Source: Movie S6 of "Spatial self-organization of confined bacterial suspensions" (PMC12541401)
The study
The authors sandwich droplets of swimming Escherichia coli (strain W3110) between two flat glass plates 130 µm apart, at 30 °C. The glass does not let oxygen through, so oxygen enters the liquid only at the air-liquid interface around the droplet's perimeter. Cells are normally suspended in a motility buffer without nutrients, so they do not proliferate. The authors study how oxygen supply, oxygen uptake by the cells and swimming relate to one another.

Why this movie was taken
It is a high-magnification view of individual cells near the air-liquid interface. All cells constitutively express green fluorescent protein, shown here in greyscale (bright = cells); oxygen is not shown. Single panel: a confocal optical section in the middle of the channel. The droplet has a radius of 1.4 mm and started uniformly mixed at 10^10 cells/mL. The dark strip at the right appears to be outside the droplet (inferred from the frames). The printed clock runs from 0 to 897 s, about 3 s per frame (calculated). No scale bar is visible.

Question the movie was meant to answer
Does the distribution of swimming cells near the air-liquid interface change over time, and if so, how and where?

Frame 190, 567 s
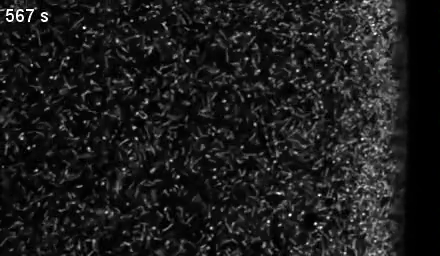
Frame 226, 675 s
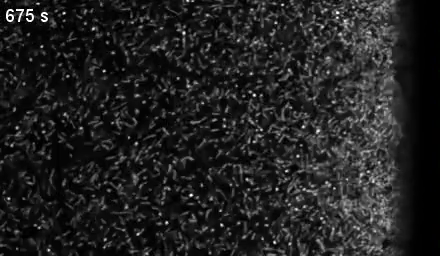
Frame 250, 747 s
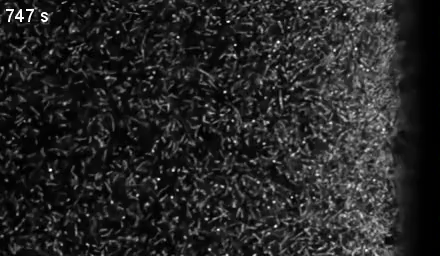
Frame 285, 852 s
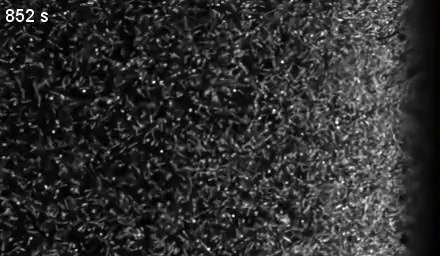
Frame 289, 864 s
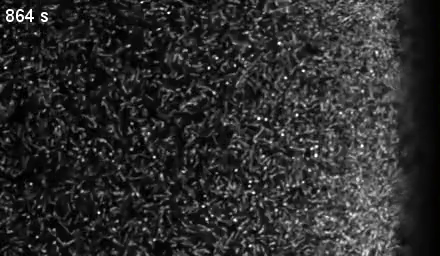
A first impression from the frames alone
Accumulation restarts after a pause of several minutes. Seen: rods crowd the interface until about 225 s and change little to 453 s. The shoulder is slightly sparser at 567 s, then becomes clearly denser and deeper until about 850 s. A uniform suspension relaxing to one aerotactic balance should approach a single plateau. Established: run-and-tumble spreading over about 100 µm takes roughly a minute, so a restart minutes later suggests that a boundary condition changed. Inference: falling respiration per cell, as reserves run down without nutrients, could let oxygen reach stranded, immotile cells deeper in the droplet and release a second supply. The widening motile zone in a companion droplet fits this, but this movie does not show it. A meniscus or focus change is the main rival.

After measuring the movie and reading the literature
Edge crowding pauses, dips, then restarts
In one filmed droplet, swimming bacteria crowd the air edge in two bouts separated by a plateau and slight decline; the second bout starts at the edge itself, around when the droplet's optical edge changes, so a shifting meniscus or image plane is the leading but untested cause, and a late supply of cells from the core is unlikely.

The test that would settle the cause, depth stacks of the meniscus in replicate droplets, does not exist in these files. What follows rests on one droplet in one field.

The first reader saw crowding at the air edge stop for minutes and then restart. That is really in the pixels. Fluorescence climbs quickly to about 225 s, levels off, falls from 360 to 560 s and climbs again to the end. Counts of in-focus rods follow the same course away from the most crowded band, while the contrast of single rods is steady, so bleaching is not the cause. The plunge at the very end is a blank last frame.

The proposed cause, cells freed from an oxygen-starved core, is not supported. The restart is earliest beside the interface, near 500 s, and reaches the rest of the field near 590 s. A core would lie most of a millimetre away, about half an hour by random swimming (calculated). Simulations with published parameters form no core here, but they also give almost no edge crowding, so the model is a weak guide.

What is seen to change is the edge. Until 432 s it is sharp. Then a blurred skirt appears outside the last focused rods, and from 555 s it grows to about 15 µm. A stray frame at 21 s, apparently from another plane, holds about 50% more objects. In one other droplet the rim visibly spreads. I therefore favour a meniscus or optical-plane change, at about 45%.

Several measurements speak against it. The decline begins before the skirt, and the innermost restart precedes the skirt's second growth by about a minute. Moment-to-moment changes correlate weakly. Rod shape shows no drift onto the glass, and the crowded zone deepens from 18 to 39 µm, so some redistribution is probably real. The spreading droplet shows no accumulation, and the denser droplet has its second rise with a nearly fixed outline.

The main biological rival is slow oxygen drawdown. It can delay accumulation if oxygen entry is several times weaker than published, but none of eight settings gave a rise, dip and rise. The denser droplet, filmed through its depth, does show a small dip and second rise while its core shrinks.

The paper shows this experiment at 0, 7 and 16 min only, with the haze visible in the last panel but not discussed. I found no mention of a pause.

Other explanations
1. Oxygen drawdown by the cells steepens the gradient after some minutes (about 25%; untested, no oxygen image). For: published uptake at 10^10 cells/mL would empty the buffer in about 400 s (calculated); in my simulations edge accumulation is delayed to about 480-840 s when the oxygen transfer coefficient is cut 3- to 10-fold. Against: at the published coefficient the model gives at most 1.2-fold edge enrichment, and 0 of 8 settings produced a rise, dip and rise.
2. First reader's version, falling respiration freeing stranded core cells (about 4%). Against: the restart starts beside the interface; any core would lie about 0.9 mm or more away, about 1,800 s by diffusion at 220 µm2/s (calculated; aerotactic drift could be faster); 0 of 2 simulations at 10^10 cells/mL with the published transfer coefficient formed a core. Fig. S1's caption reports steady swimming speed for 5 h, though not respiration. For: S4 shows a second rim rise while its core shrinks, and Table S2 values put this droplet near R~=1.35, so a small core is not strictly excluded. Caution: the edge-first order would also arise if cells crossed the field fast and collected at the edge.
3. Pure focus drift (part of the leading explanation): a uniform gain or density change cannot raise the shoulder-to-far ratio from 1.58 to 2.15; a depth-dependent profile could.
4. Slow collective flow or lateral drift of a denser patch (about 10%): not excluded by one field; top and bottom halves agree.
5. Gain, bleaching or compression (about 1%): disfavoured by stable peak contrast.
Remaining about 15%: unknown.

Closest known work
Nearest: PMC12541401 (opened; source): same movie, accumulation by aerotaxis, core erosion in denser droplets; what it leaves out is the plateau, decline and restart. PMC6525433 (opened, passages only): A. brasilense band that stabilises within about 2 min and stays put; same expectation of one plateau, but other species, geometry and density. PMC5516866 (abstract only): B. subtilis aerotaxis in imposed gradients; no two-step accumulation in the abstract. Bouvard et al. 2022 (cited in the SI) was not found and not read. Five searches only, so absence from print is weakly tested. Left as new: only the unexplained time course in one droplet.

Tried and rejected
Repeated frames: none. Bleaching or gain: contrast stable. Sharp fall after 885 s: blank frame 301 in the averaging. Drift onto the glass: rod shape unchanged. My own simplified simulations, 8 settings (not the authors' code): 0 of 8 gave a paused or two-step edge rise; the 50-100 µm band sometimes overshot and fell but did not rise again. The model at published parameters also fails to give the first rise, so it is a weak judge. S1: rim bands lighten as the droplet spreads, illumination uncorrected, so not a clean negative. S4: background saturated at 251, so illumination drift cannot be checked; the dip survives division by the droplet mean (1.11, 1.04, 1.21). Not run: z-stacks, replicates, oxygen imaging, cell tracking (3 s per frame is too slow).

